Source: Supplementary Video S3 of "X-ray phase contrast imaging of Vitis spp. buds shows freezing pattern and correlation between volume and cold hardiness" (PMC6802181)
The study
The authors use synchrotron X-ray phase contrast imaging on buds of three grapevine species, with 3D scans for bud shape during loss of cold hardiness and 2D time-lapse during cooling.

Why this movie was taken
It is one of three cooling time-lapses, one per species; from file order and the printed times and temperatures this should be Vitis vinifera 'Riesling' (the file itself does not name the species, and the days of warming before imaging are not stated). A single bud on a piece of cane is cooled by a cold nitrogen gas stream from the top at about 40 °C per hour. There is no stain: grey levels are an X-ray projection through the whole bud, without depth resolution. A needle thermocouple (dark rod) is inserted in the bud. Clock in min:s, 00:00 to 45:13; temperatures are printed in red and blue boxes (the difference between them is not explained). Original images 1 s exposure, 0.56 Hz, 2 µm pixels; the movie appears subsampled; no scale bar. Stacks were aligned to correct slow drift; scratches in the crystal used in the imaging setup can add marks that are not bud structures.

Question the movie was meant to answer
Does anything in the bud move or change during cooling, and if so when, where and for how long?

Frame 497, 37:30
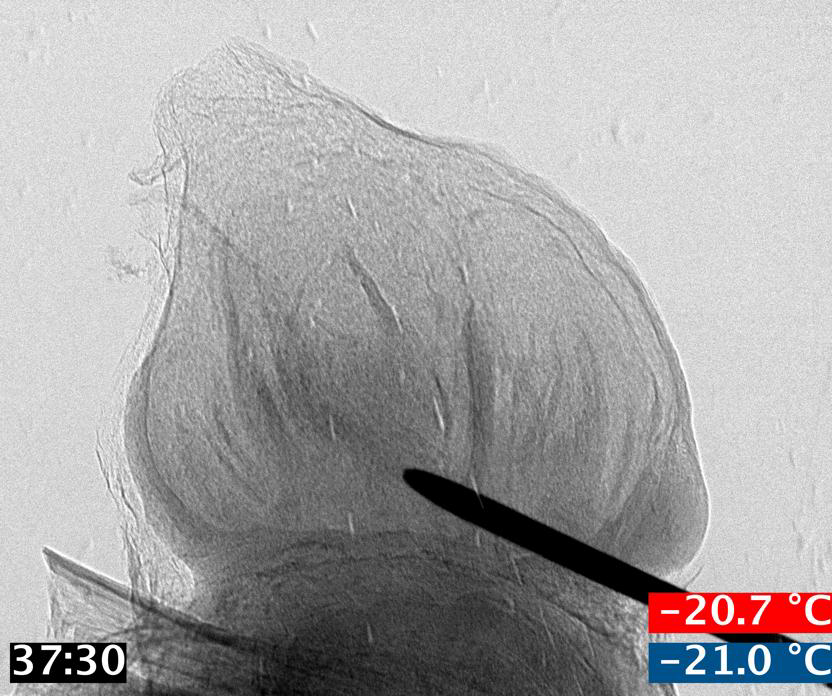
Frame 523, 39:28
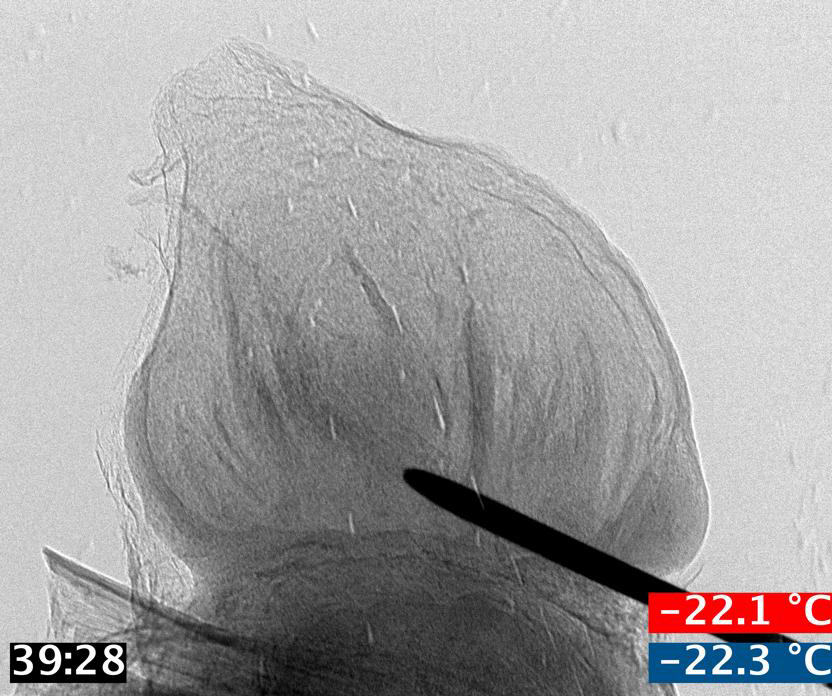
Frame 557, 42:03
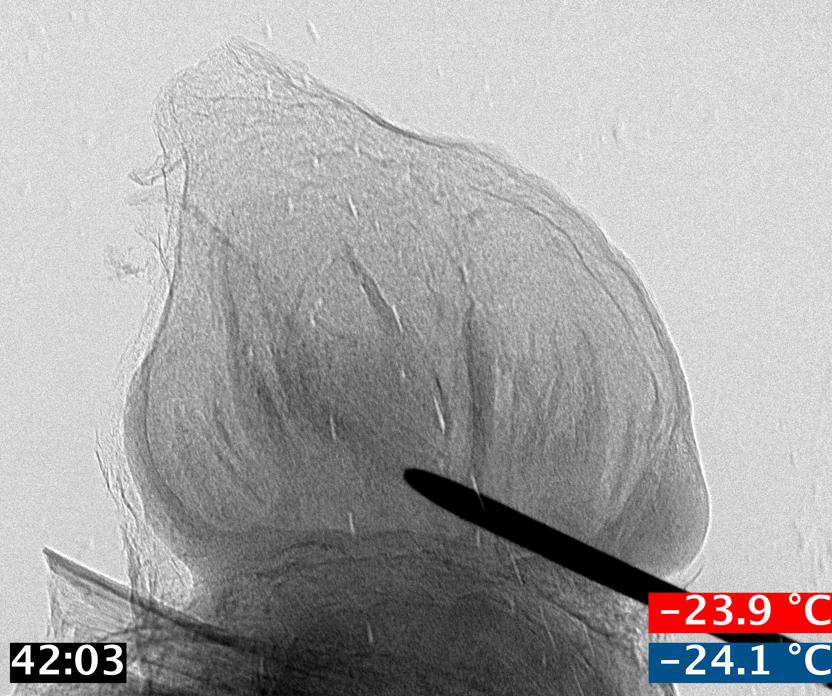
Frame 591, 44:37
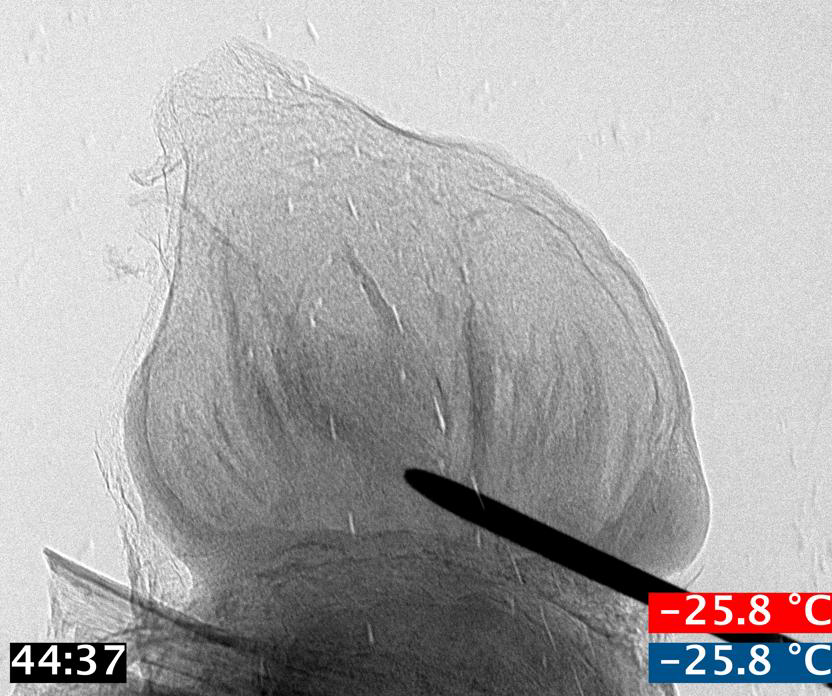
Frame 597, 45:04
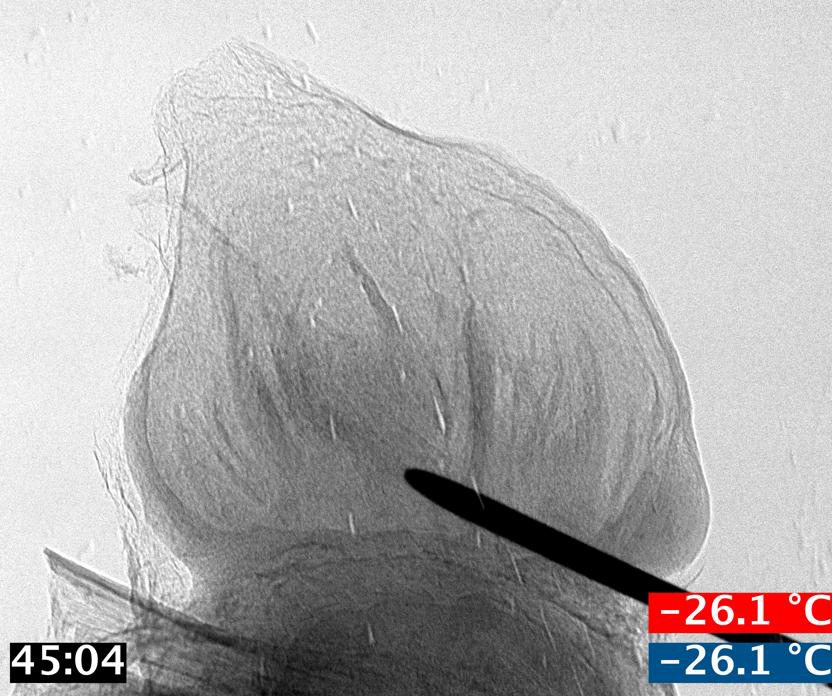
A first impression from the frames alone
Slow expansion after freezing does not slow down while the heat signal fades, and may speed up. My notes give a widening relative to just before freezing of nearly 0.1% at 37:30, 0.13% at 39:28, 0.19% at 42:03 and 0.26% at 44:37. That is about 0.02% per minute at first and nearer 0.027% per minute later; per degree it also rises. Over the same time red's excess over blue falls from 0.3 °C to zero. Simple explanations predict the opposite: residual sap concentrating in the core freezes less per degree as it cools, mechanical relaxation decays, and finished tissue should contract. Inference: a second water pool (scales, cushion, lateral bud or isolated pockets) may be freezing progressively, or ice may be growing by drawing water through the tissue, or the outline may respond late because inner gaps must close first. More than half of the total widening comes after 37:30, so the burst is not the main shape change. The values are close to the measurement limit and the illumination changes in the last frames, so the acceleration is less certain than the persistence.

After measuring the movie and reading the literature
Frozen grape bud keeps swelling as heat fades
In one grape bud (probably Riesling) that froze at about −18 °C, the core swelled quickly, and then the sides, base and cane kept widening slowly for about ten more minutes of cooling, even as the heat signal faded away.

The cause of this late swelling is untested: there is one bud, no hold in the same species, no cane temperature and no 3D view. What follows separates what is seen from what is inferred.

When a supercooled grape bud freezes, water expands and tissue moves. The first reader noticed that this bud, probably Riesling, kept widening after its heat signal faded. I tracked tissue at subpixel precision and compared bud, base, cane and detector scratches.

The widening is real. The bud shrinks steadily as it cools, then reverses at the exotherm, frame ~445. Flank width grows to the last frame, reaching about 0.2%, some 80% of it after 37:30. Scratches show no scale change; the final illumination creates no strain in core, base or whole bud, and a synthetic 0.2% stretch is recovered.

Acceleration is narrower than claimed. Flank widening rises from 0.010 to 0.026 % per minute and vertical base strain triples, but core, lobe and whole-bud horizontal strain slow, and cane strain is nearly constant.

Local maps explain part of this. In the burst the core swells about 0.4% while the left scale zone is squeezed, so the outline lags. Later the squeezing stops, and base, cane and a band at the bud/cane junction extend. That fits two of the reader's suggestions, gap closure and a second compartment, in location but not in mechanism. The cane widens while the background does not, so the signal is in the sample; slow tilt remains possible.

Across movies, expansion continued to the end in 2 of 2 buds that kept cooling and levelled off in 1 of 1 held near −11.3 °C. Acceleration appeared in 1 of 3; V. amurensis decelerated overall, with a bump at its secondary-bud exotherm. The held bud was another species, and its movement levelled off along with its heat, so the comparison is support for temperature-driven progressive freezing, not proof.

Heat remains a puzzle. Red returns to within 0.06 °C of its extrapolated line, with no second exotherm, while base strain speeds up. Ice drawing in water would swell more per unit heat, but no ice is seen and the baseline is uncertain by about 0.1 °C.

The paper reports V. vinifera movement from 33:30 to ~36:00 and plots nothing from this movie. Our tracking shows that end time is too early. Freezing activity after heat dissipation is known from xylem sound, and ice beneath buds is known; walnut stems shrink instead. What is left as new is modest: a longer movement that shifts outward, in one bud.

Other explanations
A. Delayed outline response only (gap closure, mechanical relaxation, no new freezing), ~18%. For: left-zone compression saturates as the outline speeds up. Against: base and cane strain themselves grow, and the core does not relax back. Not separable without a same-species hold.

B. Slow tilt or sag of the bud on contracting putty (putty drift is in the paper), possibly with needle drag, ~20%. For: rigid rotation is present, the needle tip shifts +1.3 px, late strain is anisotropic, and left cane eyy is strongly negative near the junction. Scratches cannot exclude sample tilt. Against: contraction reverses at the exotherm frame; the core expands in both x and y.

C. Ice growing by drawing in water at the bud/cane junction, ~8%. For: more swelling per unit latent heat, localised band. Against: no ice is resolved; no drained source is identified (the late shrinkage of upper bud and left cane could equally be mechanical).

D. Magnification, brightness or alignment artefact, under 2%. Excluded by scratches and controls.

E. Freezing of a secondary bud, ~2%. No second exotherm and no step; a tiny or distant one could be missed.

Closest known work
Nearest: PMC6802181 (opened): same movie, core-first freezing expansion over minutes. New here: the V. vinifera movement does not end at ~36:00, and it shifts from core to flanks, base and cane.

PMC5024006 (passages opened): in frozen xylem a second phase of acoustic emission follows dissipation of the exothermal heat, as temperature falls and remaining liquid freezes. Same: freezing-linked activity after the heat fades. Differs: sound, stems, no swelling.

PMC4737071 (passages opened): walnut stems SHRINK after the exotherm, mostly −5 to −15 °C, then stabilise. Differs: opposite sign.

PMC6521125 (passages opened): translocated ice in stem, pith and scale bases beneath supercooled buds, often without detectable exotherms. Same: location, faint heat. Differs: buds still unfrozen, no time-lapse strain; such ice is not shown here.

PMC9115472 and PMC2788418: abstracts only, not opened.

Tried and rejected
First tracking run left no result; replaced by dense tracking. First stretch control gave NaN from interpolation overshoot; repeated correctly. Base strain of 1.26% near the needle tip was inflated by the needle; masked, it is 0.71/1.13%. Lobe, right base and left-cane eyy are noisy or boundary-affected and not relied on. Automatic reading of blue failed; frames were read by eye. In V. riparia tracking across the burst loses correlation, so only a post-burst reference was used. The idea that the heat fade is merely built into the straight blue line was tested against red alone and rejected. On the final check no tool calls remained, so no further test could be run.

